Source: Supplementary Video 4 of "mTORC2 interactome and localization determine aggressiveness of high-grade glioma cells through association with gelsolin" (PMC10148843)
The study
The authors use cultured human glioblastoma cells (U87MG) to ask what the kinase complex mTORC2 does in cell migration and the cytoskeleton, using inhibitors, knockdown, imaging and proteomics.

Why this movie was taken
It follows microtubule networks in living cells under three conditions, one per row: top, "Normal" (the supplement calls it serum activation); middle, rapamycin 100 nM, a conventional mTOR inhibitor used here against mTORC1; bottom, AZD8055 2.0 µM, an ATP-competitive inhibitor of mTOR kinase, used against both mTORC1 and mTORC2. Drug-treated cells were serum-starved for 24 h, then given drug with serum for imaging. Columns appear to be transmitted light (DIC), fluorescence (cyan) and their overlay. Cyan should be SiR-Tubulin, a docetaxel-based live dye for microtubules. Confocal microscope; the printed clock runs from 0 to about 23 h 46 min over 81 frames (about 18 min per frame; methods state 15 min intervals). No scale bar is visible in the first and last frames.

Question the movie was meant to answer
Do the microtubule network and the cells' shape and movement differ between the three conditions over time, and if so how?

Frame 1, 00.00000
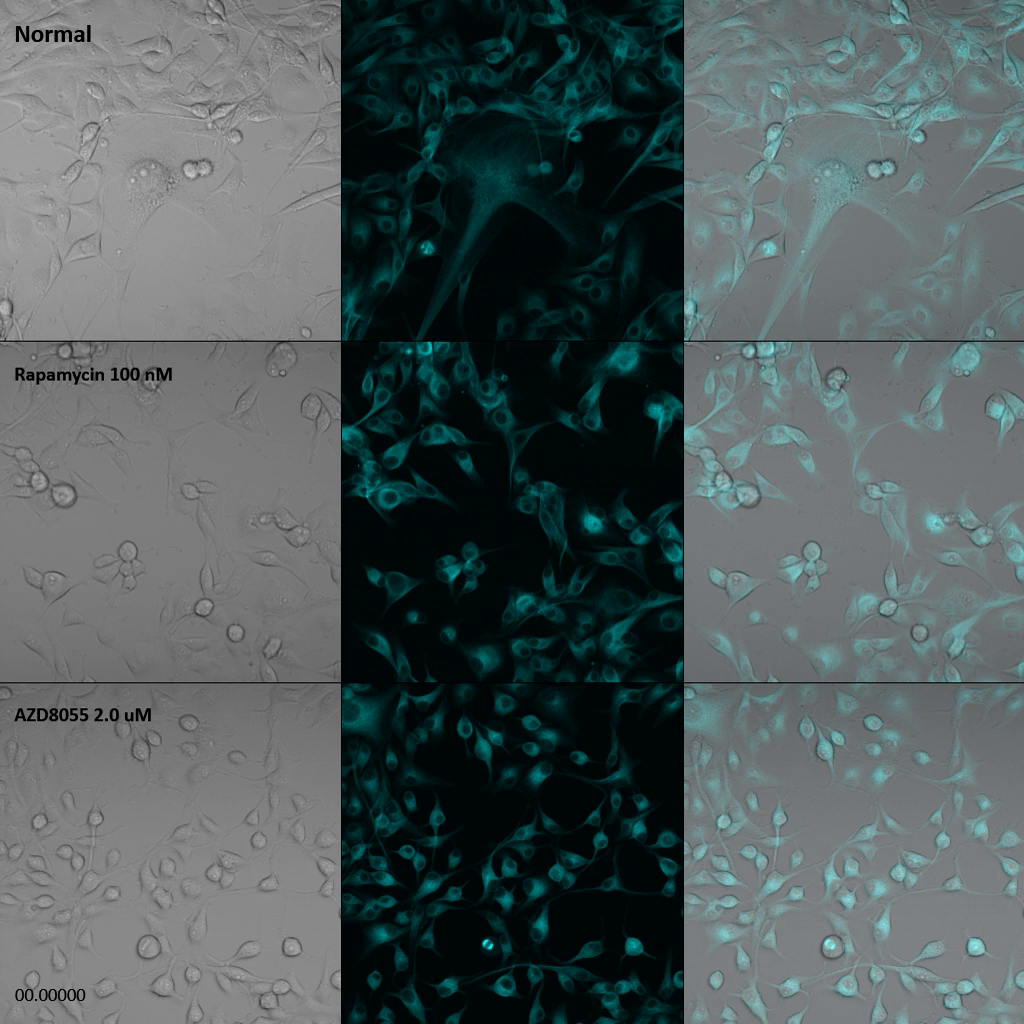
U87MG glioblastoma cells crawl by coupling actin-driven protrusion and adhesion to a microtubule network that radiates from near the nucleus, carries cargo and stabilises long processes. In other work, serum growth factors activate mTORC1, which drives protein synthesis and growth, and mTORC2, which phosphorylates AKT and PKC and influences the cytoskeleton. Rapamycin mainly blocks mTORC1, while AZD8055 blocks both, so effects unique to AZD8055 would point toward mTORC2, though fuller mTORC1 inhibition could also explain them.

The rows already differ. Serum-activated cells are crowded, well spread and elongated, and one giant, vacuole-bearing cell fans its microtubules into a broad sheet and long tapering arms. Rapamycin-treated cells are a mixture: many are spread and polygonal, with SiR-Tubulin surrounding dark nuclei and filling the tapered extensions, while others are rounded or clustered. AZD8055-treated cells have mostly small, compact, teardrop-shaped bodies with thin processes, suggesting reduced spreading. One rounded cell there has a compact, intensely labelled pair of bands, probably a mitotic spindle, so division may not be fully blocked.

Starvation, local density or drug exposure before the first image could contribute to these starting differences. SiR-Tubulin, being taxane-based, may itself stabilise microtubules in all three rows.

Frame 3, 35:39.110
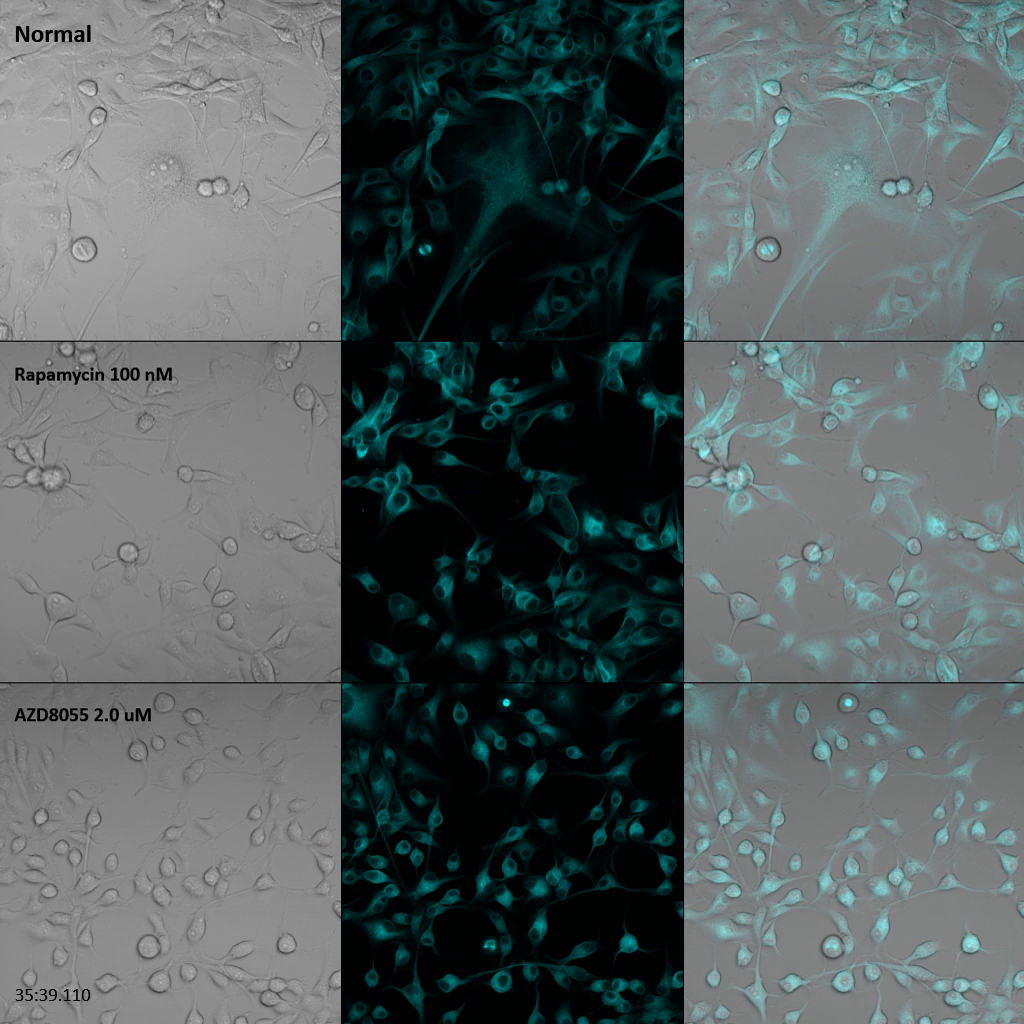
The treatments now separate by motility: over about 36 minutes serum-activated and rapamycin-treated cells remodel and move, while most AZD8055-treated cells stay nearly in place, keeping their teardrop bodies and thin processes. Rapamycin-treated cells shift neighbours within clusters, and one broad polygonal cell narrows into a body with thin arms. Serum-activated cells rearrange around a widening gap, and the giant cell's microtubule fan becomes more diffuse, through remodelling or a focus change. Motility persisting under rapamycin but not AZD8055 fits an mTORC2 contribution, though fuller mTORC1 loss remains possible.

Microtubules are also being rebuilt for division. A serum-activated cell rounds up, and SiR-Tubulin marks two spindle halves flanking a chromosome plate, consistent with metaphase. The AZD8055 cell with the probable spindle remains round and undivided, its signal dimmer; another has rounded around one intense focus, probably an assembling or end-on spindle. Mitotic entry therefore probably continues, but a delay cannot yet be judged, especially with a taxane-based dye present.

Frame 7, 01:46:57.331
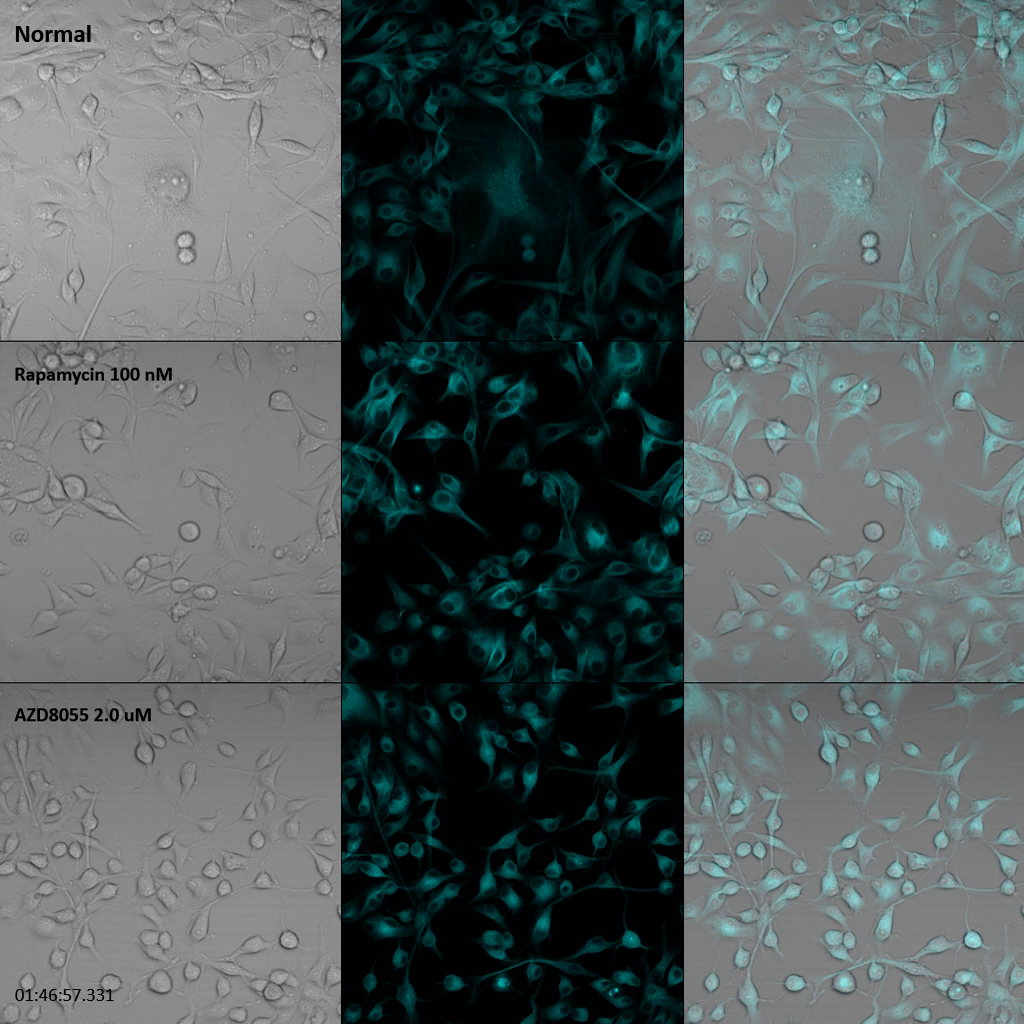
Cells in all three rows now complete mitosis, so neither drug, nor the taxane-based dye, blocks division here, and the AZD8055 spindles did resolve. The serum-activated metaphase cell splits amid surface blebbing within about 18 minutes; SiR-Tubulin then marks a probable midbody bridge between the daughters, which flatten into tapered cells within the hour. Under rapamycin, the three-armed cell retracts, rounds around a spindle, divides and starts to respread, while a clustered neighbour builds another compact spindle focus. Both AZD8055 mitoses produce paired daughters, and by the end two more cells there carry new spindles, so mitotic entry continues under the drug.

The AZD8055 daughters remain compact. That hints that rebuilding adhesions and actin protrusions is impaired rather than spindle assembly, but few cells, unequal times since division and the compact shape of undivided neighbours make this tentative.

Between divisions, rapamycin-treated cells still stretch and regroup, whereas most AZD8055-treated bodies barely travel. Their microtubule-filled processes persist, and one cell bears several long arms, so process formation alone is not sufficient for translocation.

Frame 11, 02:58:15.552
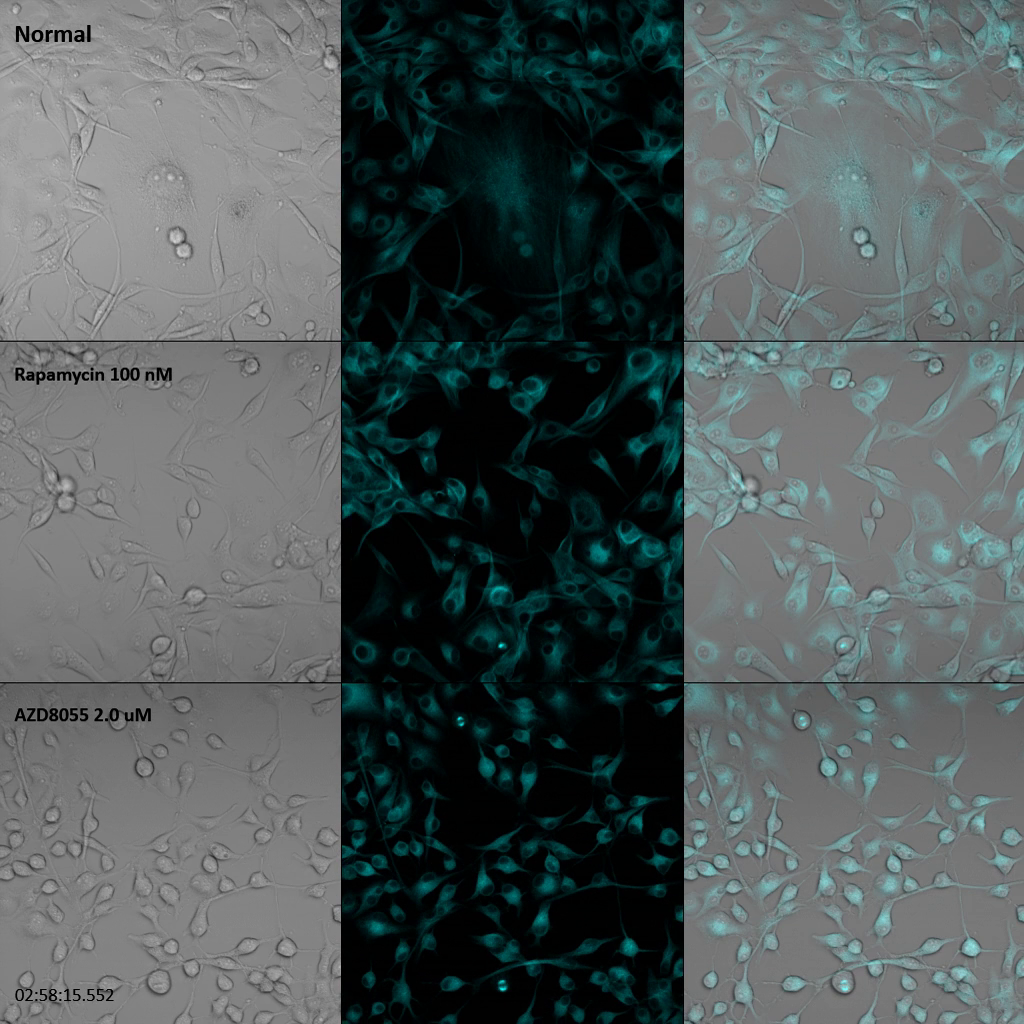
Mitosis keeps finishing in both drug-treated rows, and the rows differ mainly in how fast daughters rebuild attachment. An isolated round rapamycin-treated cell assembles a spindle and splits, leaving a microtubule bridge, and its daughters are already tapering about 36 minutes later. Two cells at the nearby cluster also divide, and another spindle forms below. In AZD8055, a cell with paired spindle foci divides too. The earlier daughter pairs stay rounded for more than an hour and a half and only now begin to change: one daughter of the first division extends a tapered front, and the pair near the top draws out into an elongated shape. Adhesion and protrusion therefore recover slowly rather than fail, probably through lost mTORC2 signalling or deeper mTORC1 loss. Compactness is not unique to the drug, however: a round doublet beside the giant serum-activated cell also fails to spread.

One AZD8055 cell keeps its spindle throughout the interval, possibly a mitotic delay, while another is newly assembling one.

Serum-activated and rapamycin-treated cells keep rearranging, whereas AZD8055-treated cells largely hold position around persistent, microtubule-filled arms.

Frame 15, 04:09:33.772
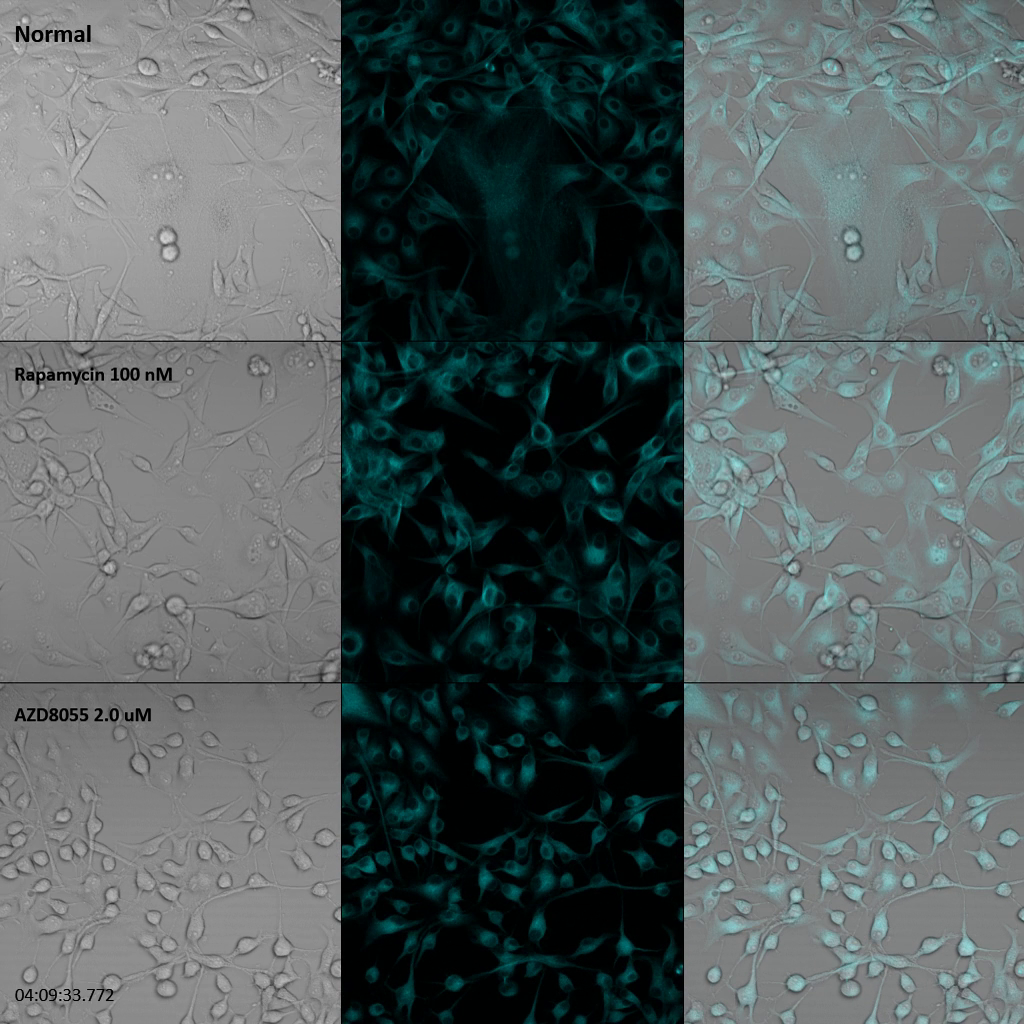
Mitosis keeps running to completion under AZD8055. Both cells with paired spindle foci divide within about an hour, so the possible delay noted earlier was at most a prolonged mitosis, not an arrest. Their daughters are still round or teardrop-shaped, but they divided too recently to show that spreading fails.

Between divisions, rapamycin-treated cells remain much more dynamic. One draws its microtubule-rich body into a knot with several long arms, and neighbours thread between clusters, while a rounded cell at the large cluster's edge briefly forms an intense spindle and then loses it, probably by exiting mitosis. AZD8055-treated cells largely keep their neighbours and long processes, consistent with weak actin-driven protrusion and adhesion turnover rather than missing microtubules.

Among serum-activated cells, the giant cell reshapes its fan into a Y-shaped array with clearer edges, suggesting partial edge retraction, as smaller cells move around it. The adjacent round doublet has still not spread. A rounded cell above probably carries a new spindle.

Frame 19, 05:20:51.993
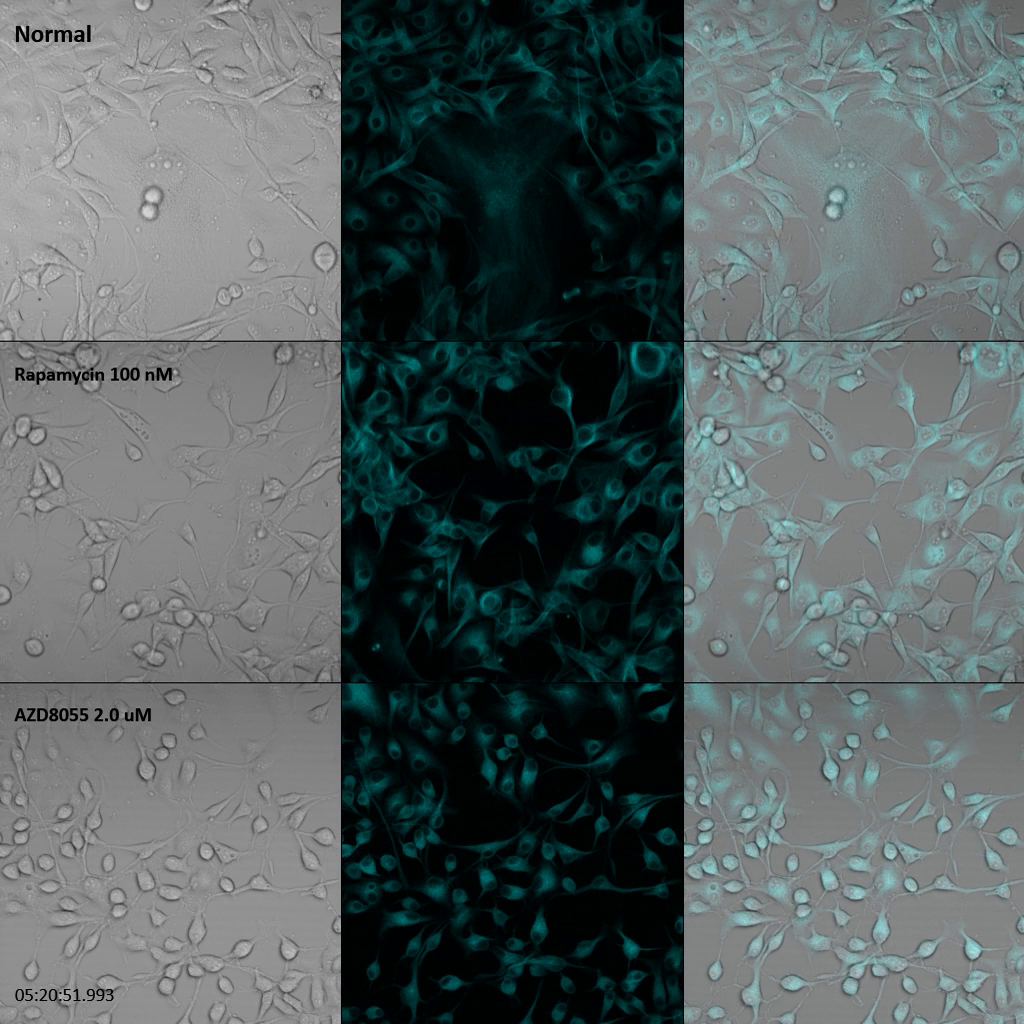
Respreading after division is quick in serum and slow, but not absent, under AZD8055. The rounded serum-activated cell noted earlier divides within 18 minutes and its daughters blend back among flattened neighbours. Another, beside the giant cell, rounds and splits, leaving SiR-Tubulin-bright foci between two round daughters, which taper within a further 18 minutes as a neighbour divides in turn. In the large rapamycin cluster, a cell rounds around an intense spindle and is probably the source of the round pair there now; an isolated spread cell has also rounded, with paired foci suggesting a new spindle.

Most AZD8055-treated daughters remain round or teardrop-shaped over another 70 minutes. One daughter of the first division, however, draws away from its sister behind a broad front and now has several points, more than four hours after cytokinesis. These cells are not frozen: a long arched process is partly lost or redirected, so microtubule-filled arms slowly remodel with little body travel.

The serum-activated doublet drifts toward the giant cell's vacuoles without spreading. It probably rests loosely on that cell, making it a weak comparison for the drug's compact daughters.

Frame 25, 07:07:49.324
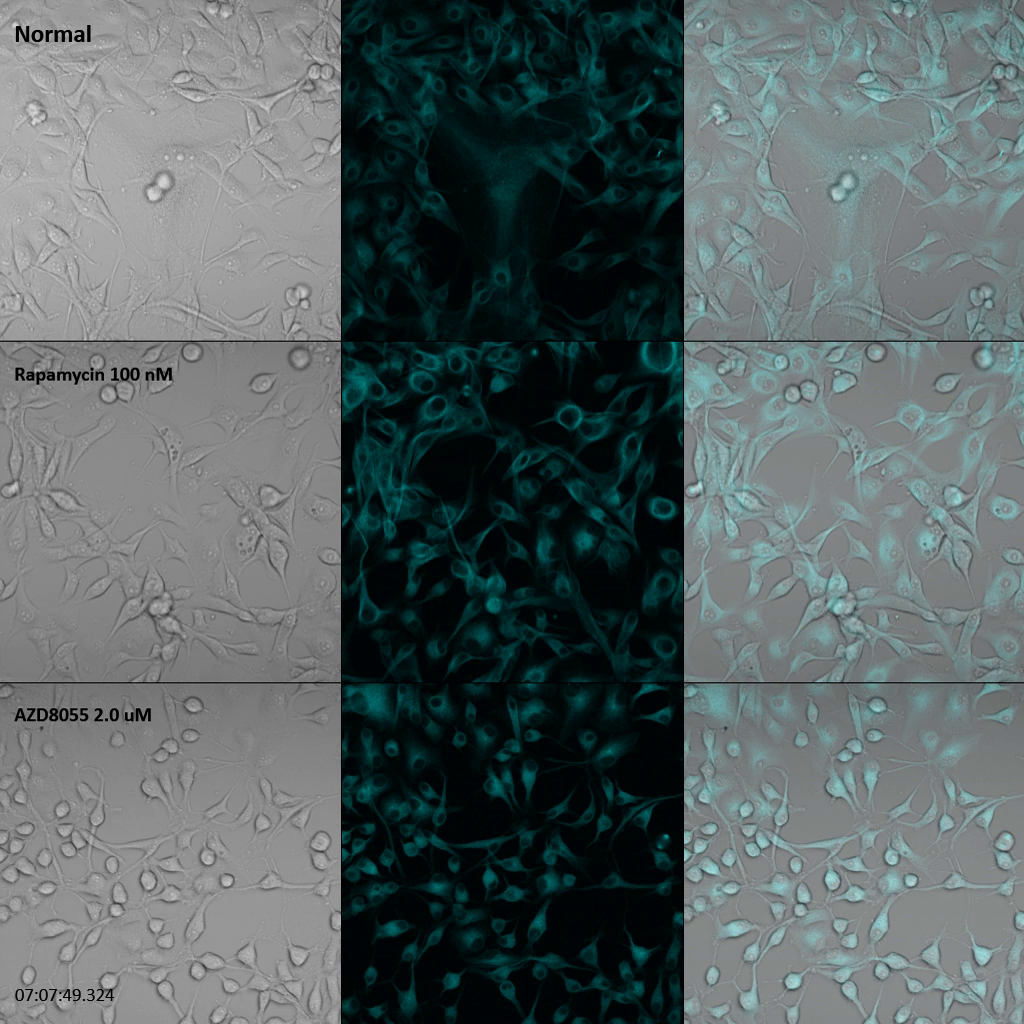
Respreading now succeeds in both drug-treated rows, but at very different speeds. The isolated rounded rapamycin-treated cell becomes a bridged pair by about 05:56, and its daughters flatten in a little over an hour. A much larger cell rounds around a spindle by 05:38, splits into two blebbing bodies by 06:14 and is elongating about 36 minutes later, so adhesion recovers without full mTORC1 activity. Rounded cells at the left cluster also give way to a fan of elongated cells. Neighbours regroup along long, curved, microtubule-filled processes that border a clear gap, while the lower cluster gathers around a rounded core.

In AZD8055, the first-divided daughter flattens into a broad cell by about 06:00, its microtubules spreading from beside the nucleus, and its sister flattens after it. The drug thus slows respreading there, to roughly five hours, rather than abolishing it. Most other bodies stay round or teardrop-shaped and in place. Near the top, a broad cell now radiates several thin processes, and a rounded cell on the right carries paired foci, probably a new spindle.

Serum-activated cells continue rounding and dividing at several sites. The earlier daughters beside the giant cell are no longer round there. The giant cell's Y-shaped array has a narrower stem, consistent with continued retraction, as smaller cells cross its base.

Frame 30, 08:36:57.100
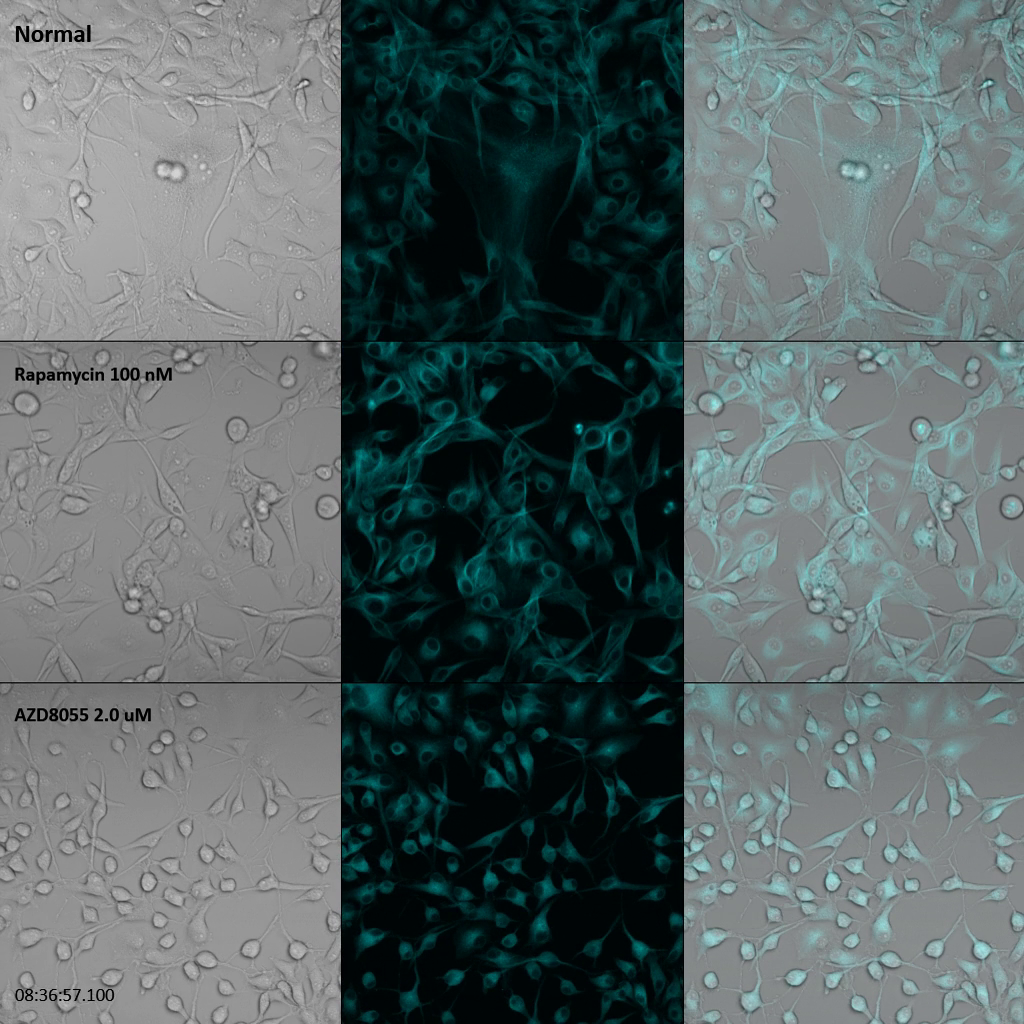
Respreading after division is again quick in serum: beside the giant cell, a cell rounds around a spindle by about 08:01 and splits by 08:19, and one daughter is already tapering 18 minutes later while its sister stays round. The giant cell keeps its funnel-shaped array as elongated cells gather at its base.

Rapamycin-treated cells keep cycling and moving. A spindle in the left cluster appears and resolves, a spread cell on the right rounds and assembles intense foci within about 36 minutes, and another at the far edge holds its spindle for at least that long. Between divisions, the left-hand fan regroups and long processes cross the former gap, so mTORC1 inhibition at this dose still permits collective rearrangement.

The AZD8055 cell with paired foci has probably divided, leaving compact neighbours. Most bodies still barely travel, although one long arm partly withdraws and thin processes redirect. Microtubules thus remain remodellable, favouring weak adhesion or actin-driven protrusion over a frozen network.

